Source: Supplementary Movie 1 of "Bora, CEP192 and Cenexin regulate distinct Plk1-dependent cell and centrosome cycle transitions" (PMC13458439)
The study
The authors deplete three Plk1 activators (Bora, and the centrosomal proteins Cep192 and Cenexin) from cultured human hTERT-RPE1 cells and ask what each contributes to Plk1 activity and location during the cell and centrosome cycles.

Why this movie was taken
It is the control (non-targeting siRNA, siControl) for a series of photobleaching (FRAP) recordings. Plk1 is tagged with EGFP at its own gene locus (green, the only channel), so brightness reports where Plk1 is. Cells in G2 were chosen by the presence of two separate centrosomal foci. A square of 2 × 2 µm around the centrosomes was bleached with full 488 nm laser power; images before and after bleaching were taken at 1% power on a point-scanning confocal microscope. The frame at which the bleach falls is not stated. Single panel, one image every 5 s; the printed clock runs from 00:00 to 03:10 (min:s). Scale bar 5 µm.

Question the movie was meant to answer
Does the Plk1 signal at centrosomes change after bleaching and, if so, how much and how fast?

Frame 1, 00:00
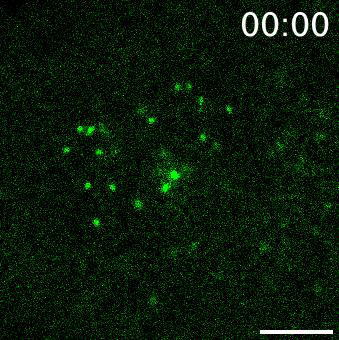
Polo-like kinase 1 (Plk1) is accumulating at the sites where this G2 cell prepares for mitosis. The kinase has a catalytic domain and a polo-box domain that docks it onto phosphorylated scaffolds. From other work, Bora helps Aurora A phosphorylate Plk1's activation loop, while Cep192 at the centrosome brings Aurora A and Plk1 together. Active Plk1 then drives pericentriolar material growth, centrosome separation and mitotic entry.

Here the two brightest foci are the duplicated centrosomes, still only about 1 µm apart, so they have not yet moved to opposite sides of the nucleus. A faint haze around them may be Plk1 in surrounding pericentriolar material or satellites, or out-of-focus signal. The dozen or so smaller spots are probably kinetochores, where Plk1 is known to load in G2; their scatter over roughly 10 µm would fit a nucleus, though no DNA or kinetochore marker confirms this. The dim background includes any freely diffusing Plk1.

Both centrosomes are bright, so this frame most likely precedes the bleach. Bleaching destroys fluorescence without removing the protein, so any return of signal would mainly report unbleached Plk1 arriving as bleached molecules leave. It would measure exchange, not kinase activity. The kinetochore-like spots outside the target can serve as an internal reference.

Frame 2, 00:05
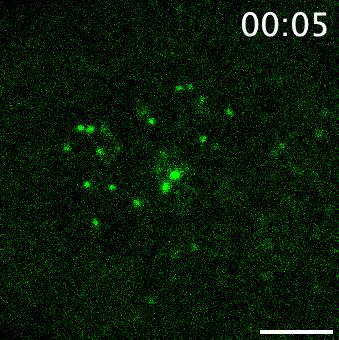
Plk1 remains concentrated at both centrosomes, so the bleach has not yet fallen and this is a second baseline image. The two foci keep their spacing of about 1 µm, and the upper one looks only marginally broader, within scan noise. Stable brightness over 5 s does not mean the kinase is static: if binding and release balance, individual Plk1 molecules could be swapping unseen, which is what the bleach is meant to expose.

The kinetochore-like spots persist but shift by about 0.1–0.2 µm. The shifts look coordinated, with upper spots moving right, right-hand ones down, left-hand ones up and lower ones left, while the centrosomes barely move. That hints at a small turn of the nucleus, which would support these spots lying on chromosomes in one nucleus. In other cells, dynein pulling on microtubules can rotate nuclei, but one interval cannot establish rotation or its cause here.

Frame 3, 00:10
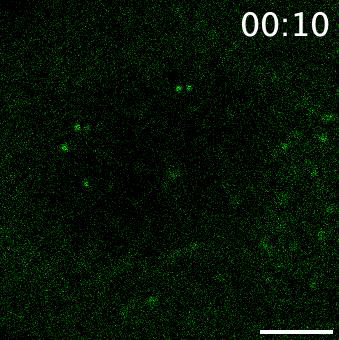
The bleach fell between these two frames, so Plk1-EGFP at both centrosomes has gone dark in under 5 s, to about 15% and 10% of its earlier signal. The protein is presumably still docked there; so abrupt a loss fits bleaching better than release or degradation. The upper centrosome keeps a weak, diffuse patch, which could be Plk1 that escaped the laser or unbleached Plk1 already arriving.

The loss reaches far beyond the stated 2 µm square. Most kinetochore-like spots within about 6 µm drop to roughly 10%, while the pair just beyond, above the centrosomes, and the outermost left-hand spot keep 90% or more; others along the left edge keep intermediate amounts. The surviving pair is as sharp as before, so this is not defocus. A boundary this steep suggests that laser light directly reached a field some 10 µm wide.

The diffuse haze between the spots also falls by nearly half. Much of the soluble Plk1 around the kinetochores is therefore bleached, and these sites can only refill from what is left.

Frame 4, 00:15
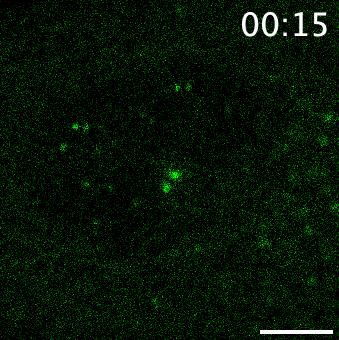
Both centrosomes regain bright Plk1-EGFP within 5 s, to nearly 70% of their starting signal. They reappear as two foci still about 1 µm apart, as expected if unbleached kinase is refilling the same docking sites. New synthesis and EGFP maturation are far too slow, so bleached Plk1 is probably leaving and fluorescent Plk1 arriving from the soluble pool. Such quick turnover would let kinase activated at the centrosome spread through the cell.

The two sides of the nuclear envelope now look different. The cytoplasmic haze beside the centrosomes recovers about half of its loss, while a broad oval holding the kinetochore-like spots stays dark. That oval is probably the nucleus, whose Plk1 can be replenished only through nuclear pores; the centrosomes lie outside the envelope and can draw on the cytoplasm.

Within the oval, bleached spots rise from about 10% to 25%, while the surviving ones fall from about 85% to 60% yet remain sharp. Opposite changes in one nucleus suggest that kinetochore Plk1 also exchanges, sharing a diluted fluorescent pool, rather than a shift in focal plane.

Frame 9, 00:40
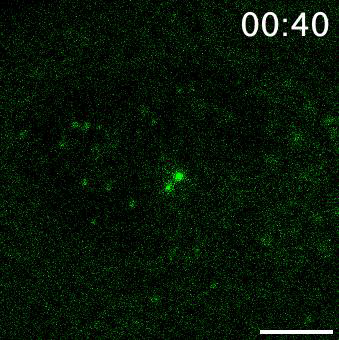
Plk1-EGFP keeps building on the centrosomes, most clearly at the upper one, which passes 90% of its starting signal while the lower one reaches about 75%. Most of the return came in the first 5 s, followed by a slower gain. Plk1 probably binds its polo-box docking sites only briefly; the slower phase could reflect tighter-bound Plk1 or resupply of the partly bleached soluble pool.

The surviving kinetochore-like spots lose roughly another third over these 25 s, to about 40% of their original signal, as bleached spots level near 30%. The cytoplasm dims by only a few per cent, so imaging bleaching is too small to explain the fading. Kinetochores thus seem to swap Plk1 with one another through the nucleoplasm within tens of seconds. Their weak return probably reflects a nuclear pool short of fluorescent Plk1 more than slow turnover, since the nucleus stays dark while the cytoplasm has refilled.

The spots have turned clockwise by about 3° since 00:00, but the centrosomes have moved about 0.2 µm the other way, away from the spot to their lower left. They are therefore not rigidly fixed to the nucleus. Their spacing stays about 1 µm, without visible separation.

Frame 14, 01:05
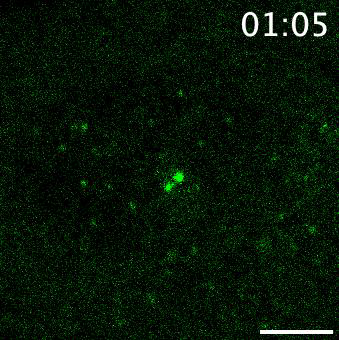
Plk1 exchange at the centrosomes seems to be nearing a steady state, with fluorescent kinase now occupying docking sites at both. The upper centrosome is already close to its starting signal and changes little. The lower one, held near 75% at 00:40, climbs to about 85–90% from 00:45 onward and narrows the gap. Its earlier dimness is therefore unlikely to reflect only a smaller scaffold; slower replacement of bleached Plk1 or a small shift in depth fits better. The display clips the brightest parts, so a little remaining recovery could be hidden.

The left-hand kinetochore-like spots keep their arrangement and stop fading. Survivors now flicker around 40–45% of their starting signal and the bleached spots around 30%, with the nucleus still darker than the cytoplasm. Levelling of this kind is what exchange predicts once Plk1 has mixed through a closed nuclear pool: each kinetochore settles at the pool's remaining fluorescent share. It gives no sign that kinetochores bind Plk1 much longer than centrosomes do.

The centrosomes stay about 1 µm apart.

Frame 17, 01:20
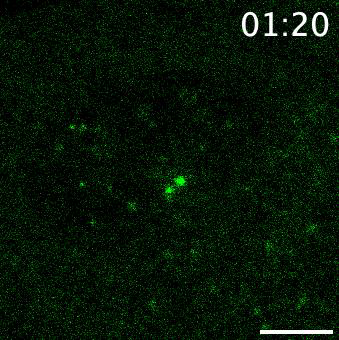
Plk1 exchange at the centrosomes appears to have levelled off: both keep their bright signal over these 15 s with no clear further gain, as expected once fluorescent kinase arrives about as fast as it leaves. Near-saturated display could still hide slow recovery. A faint extension below the lower centrosome could be Plk1 in pericentriolar material or satellites, but it is clear only at 01:20.

The centrosome pair drifts together by about 0.25 µm, mostly between 01:05 and 01:15. The kinetochore-like spots above and to the right move down by similar amounts, 0.2–0.3 µm, while the left-hand spots hardly move. Such unequal shifts fit a nucleus turning clockwise by about 1.4° around a point near the left-hand group, and rule out simple stage drift. That turn would carry the pair downward by about 0.17 µm, so most of its motion may be passive carriage by the nucleus; a slight extra movement to the right, about 0.15 µm, probably comes from forces on the centrosomes' own microtubules. Their spacing remains about 1 µm: they travel as a linked pair, without visible separation.

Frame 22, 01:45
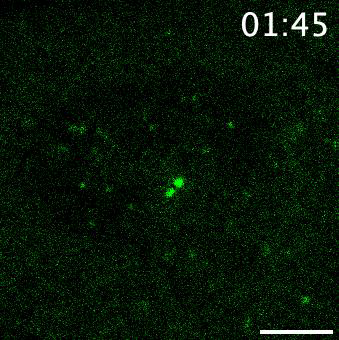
Plk1 at the centrosomes stays at its plateau: both keep their bright signal for another 25 s with no clear gain or loss. This suggests that binding and release remain balanced, although near-saturated display still limits what the eye can judge.

The pair drifts another 0.15 µm, mostly in the first 10 s, about as far as the kinetochore-like spots above and to the right, so the nucleus may simply be carrying it. The lower centrosome also shifts by about 0.2 µm between 01:20 and 01:25 and then holds its place, turning the line joining the two by roughly 10°, with spacing still close to 1 µm. Small microtubule forces could tilt a tethered pair this way, though a tilt in depth would look similar. The faint extension I noted at 01:20 does not persist separately, so I now doubt it was a distinct Plk1 pool.

The left-hand kinetochore-like spots move only about 0.1 µm. Bleached and surviving spots now overlap in brightness, at roughly 35–45% of their starting signal, as expected if all draw Plk1 from one mixed nuclear pool.

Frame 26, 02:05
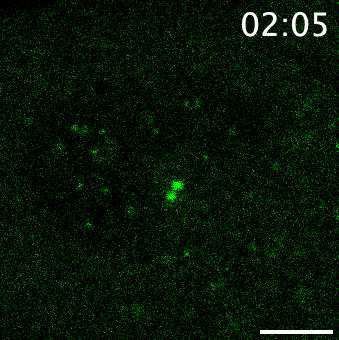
The nucleus is probably turning slowly, carrying its Plk1-bearing kinetochores as one body. Over these 20 s the spots above move right and down, those near the centrosomes down, and those below left, while the far-left ones barely move vertically. Shifts reach about 0.4 µm and build over successive images, fitting a clockwise turn of roughly 2° and continuing the turning first hinted at by 00:05. Two doublets keep their ~0.7 µm spacing, as sister kinetochores might.

The centrosomes drift about 0.2 µm, much as that turn would carry them, consistent with tethering to the nucleus. In other human cells, dynein recruited to nuclear pores in G2 keeps centrosomes close to the nucleus and opposes kinesin-1 (PMC2850381); dynein on microtubules is a possible driver here too. Yet the pair's own axis tilts about 10° the opposite way, so the two centrosomes are not locked to the nuclear surface.

Plk1 holds its plateau at both centrosomes, still about 1 µm apart, so exchange stays balanced as they move.

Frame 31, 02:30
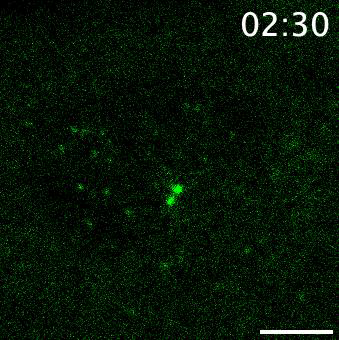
The centrosomes move through the cell as a tethered pair, probably carried largely by the turning nucleus, while Plk1 keeps exchanging at both. The pair travels about 0.3 µm downward in small steps, keeping its tilt and a spacing of 0.9–1.0 µm, so the G2 linker still appears to hold and no lasting separation has begun.

The faint kinetochore-like spots flanking the pair, about 3 µm away on either side, drop by about 0.2 µm, and those farther above and right by 0.2–0.3 µm, while the left-hand group moves 0.1 µm or less. This again fits a clockwise turn, now of about 1°, around a point near the left-hand spots. It would carry the centrosomes some 0.2 µm, so they outrun it by only about 0.1 µm, close to the measurement error. Passive carriage can therefore account for most of their movement; a small push or pull of their own remains possible.

Plk1 stays at its plateau more than two minutes after the bleach, suggesting that the docking sites keep their occupancy while moving. The nucleus still has not regained its lost fluorescence, so Plk1 import seems slow on this time scale.

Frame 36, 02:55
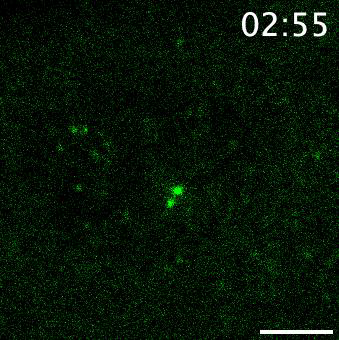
The nucleus is probably still turning while its tethered centrosome pair lags behind. Of the kinetochore-like spots, the faint pair above the centrosomes drops by about 0.45 µm in small steps, one farther right by almost 0.7 µm, and one to their lower left shifts about 0.3 µm down and left; the far-left group barely moves. Movement that grows with distance fits a roughly 3° clockwise turn about a point near that group.

Such a turn would carry the centrosomes about 0.35–0.4 µm, yet they move only about 0.1 µm, mostly early. Until 02:30 they had largely travelled with their neighbours; now they trail them, so their coupling to the nucleus looks loose. Microtubules anchored elsewhere may be holding them back.

Plk1 keeps its plateau at both centrosomes: a slight dimming of the lower one late in this interval stays within the range of its earlier flicker. Their spacing fluctuates around 1 µm, without sustained separation.

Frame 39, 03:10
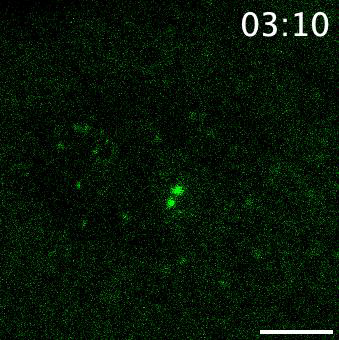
Plk1 ends the recording still exchanging in balance at both centrosomes. Their signal shows no net change over this interval, and the upper one's ragged edge at 03:10 is a single-frame change that need not mean Plk1 is spreading. Overall, about 60–70% of the signal returned in the first 5 s after the bleach image, with smaller gains over about the next minute and then a plateau at roughly 90–95% of the start. This fits mostly short-lived docking in this control cell, though clipping of the brightest parts makes these values approximate.

The kinetochore-like spots remain at only a quarter to a third of their starting signal, in a nucleus that is still darker than the cytoplasm around it. The two compartments evidently mix far more slowly than Plk1 exchanges at either site.

The centrosomes stay in place, about 1 µm apart, so the movie ends without visible separation. Around them the nucleus keeps turning: spots above and right drop 0.1–0.3 µm, left-hand ones rise about 0.1 µm and lower ones slide left, a clockwise turn of about 2° that leaves the centrosomes behind.

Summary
In this control G2 cell, Plk1 concentrates at two centrosomes and on smaller, probably kinetochore, spots (00:00). Other work shows that its polo-box domain docks it there on phosphorylated scaffolds, and that Aurora A, helped by Bora and Cep192, activates it before mitosis. The bleach, between 00:05 and 00:10, darkened both centrosomes. Fluorescent Plk1 was back on both by 00:15, built up further until about 01:05 and then held a plateau to 03:10. Bound Plk1 is therefore probably replaced continually from a mobile pool, without a net change in occupancy.

The bleach also took most kinetochore-like spots and about half of the haze around them, and left a dark oval, probably the nucleus, that stayed dark while the cytoplasm refilled within seconds. Inside it, bleached spots brightened and surviving ones faded until they converged.

The nucleus turned clockwise by roughly 14°. The spot pair above the centrosomes moved about 2 µm right and down, while the far-left spots moved much less; a purely rigid turn does not fit every spot, so some deformation is likely. The centrosomes moved about 1 µm but stayed 1 µm apart, without visible separation.

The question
Yes. Centrosomal Plk1-EGFP falls to about 15% and 10% of its starting level at 00:10, then returns. Both centrosomes reach nearly 70% by 00:15. The upper passes 90% by about 00:30 and the lower approaches 90% by about 01:00; they then plateau at roughly 95% and 90%. The fast phase has a half-time of about 5 s or less, so one image per interval barely resolves it.

Recovery is thus fast and nearly complete. The exact values are uncertain because the display clips the brightest parts and the bleach removed part of the soluble pool. Defocus is unlikely, since surviving spots stay sharp. Another control cell from the study (DMSO) behaves alike, regaining over 90%. Recovery reports exchange, not kinase activity, and control cells alone cannot show what the activators contribute.

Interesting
Kinetochore-like spots end at only a quarter to a third of their starting signal while centrosomes recover. The best explanation is a nuclear pool that was bleached and refills slowly by import: bleached spots rise within 5–30 s and unbleached ones fall over tens of seconds, so kinetochore Plk1 does exchange, but within a depleted compartment. Confidence is fairly high, and the DMSO control shows the same pattern. In other cells Plk1 enters the nucleus by importin (PMC8755526). Bleaching a single kinetochore, with nuclear-envelope and kinetochore markers, would test this; so would bleaching a whole nucleus and following its refilling.

The centrosomes slip relative to the nucleus: the spot to their lower left goes from about 2.2 to 3.2 µm away from the lower one, while the pair above comes closer. They trail the nuclear turn at the start and after 02:30, and from 01:20 their own axis tilts the opposite way. Loose nuclear tethering or opposing microtubule forces could explain this. I am moderately confident, since depth is unseen. Three-dimensional tracking with DNA and nuclear-envelope markers, with and without dynein inhibition, would help.

The upper centrosome regains Plk1 sooner than the lower, which catches up over about a minute. Mother and daughter centrosomes may differ in Plk1 docking, but confidence is low because depth and display clipping could mimic it. A mother-centriole marker and separate recovery curves from many cells would tell.

